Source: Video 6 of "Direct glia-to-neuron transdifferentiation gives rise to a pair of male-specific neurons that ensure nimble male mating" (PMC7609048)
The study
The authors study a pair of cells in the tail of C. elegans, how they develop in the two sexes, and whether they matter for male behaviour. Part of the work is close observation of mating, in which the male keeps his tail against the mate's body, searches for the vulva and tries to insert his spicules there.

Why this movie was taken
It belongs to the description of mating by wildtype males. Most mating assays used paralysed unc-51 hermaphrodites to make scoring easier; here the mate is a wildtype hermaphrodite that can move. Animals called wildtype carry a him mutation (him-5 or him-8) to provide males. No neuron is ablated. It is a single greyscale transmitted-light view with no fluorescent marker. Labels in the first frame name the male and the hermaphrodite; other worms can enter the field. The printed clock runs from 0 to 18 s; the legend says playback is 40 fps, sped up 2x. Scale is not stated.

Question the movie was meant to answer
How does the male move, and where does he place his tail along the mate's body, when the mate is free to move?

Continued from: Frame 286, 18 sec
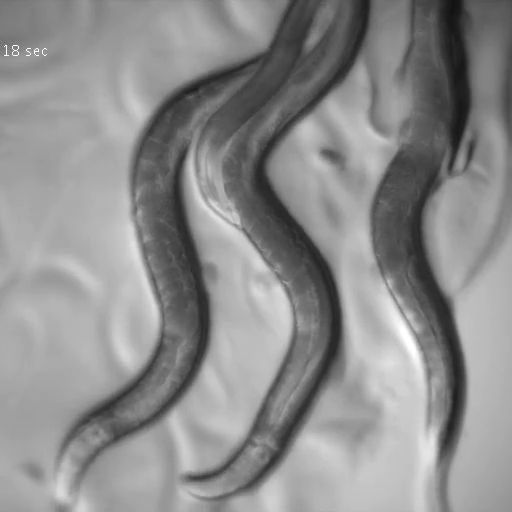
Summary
Male mating couples whole-body locomotion to tail contact. In other work, ray touch drives backing, and the hook and postcloacal sensilla detect the vulva, where the male pauses and prods with his spicules (PMC3618225). Here the male backs along the hermaphrodite's flank from 0 to about 3 s, gaining on her as she crawls forward, until his tail rides over a bump fixed on her body, probably her vulva. From about 3.5 to 6.5 s he matches her, even as she speeds up, and stays there. He then stops, letting her slide on, and from just before 8 s moves forward, exposing a notch at the same place as the bump; the authors label this a Molina manoeuvre. His fan is nearly still on the agar from about 10 s while she crawls on, to a gap of nearly four body widths. She reverses at about 12.6 s and he resumes backing at about 13.5 s; his fan covers the notch again between 15 and 16 s. He then follows her backward and, from about 17.4 s, forward, keeping his place. Vulva recognition probably explains both holds, but sensory activity and spicule insertion are not visible.

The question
The movie answers this clearly for movement and tail placement, only partly for vulva recognition, and not at all for insertion. With a free-moving mate, the male keeps his fan on one flank and changes his locomotion: he backs to scan (0–3 s), matches her at the probable vulva (4–6 s frames), slides forward off it (9 s), backs to it along the same side (14–15 s), and holds there while she moves (18 s). No tail turn is seen. The bump ahead of him at 1–2 s and the notch exposed at 9–15 s lie at the same place on her body, which best locates the target. In the study's movie of a paralysed mate, a male likewise slides forward to the tail base and backs to the vulva along the same flank, so a moving partner is not needed for the manoeuvre. With one pair of each, the effect of her movement on its timing cannot be judged.

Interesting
1. The male's locomotion reverses without his tail letting go. Tail pressing and body-wall drive may be controlled separately, sparing him a new search. I am confident of the contact, moderately of the separate control. Calcium imaging of tail muscles and the forward and backward command neurons, with ray-neuron silencing, would test this.

2. He stays at one site as she changes speed and direction, yet from 7 to 13 s she slides freely past the same pressed fan. Tail pressing alone therefore does not tow him; at the vulva he either matches her actively or gains an extra grip, and I cannot separate these. Moving a restrained mate at set speeds while tracking his body-wall waves, with hook, postcloacal or spicule ablation, would help.

3. She reverses about a second before he does, shortening his return. Her reversal could be a response to his contact, to a neighbour, or chance, and her flank sliding the other way under his rays could have prompted his backing. My confidence in any link is low; the male on a paralysed mate turned back without such a cue. Reversal timing could be compared across many pairs, with and without male contact, using touch-insensitive hermaphrodites.

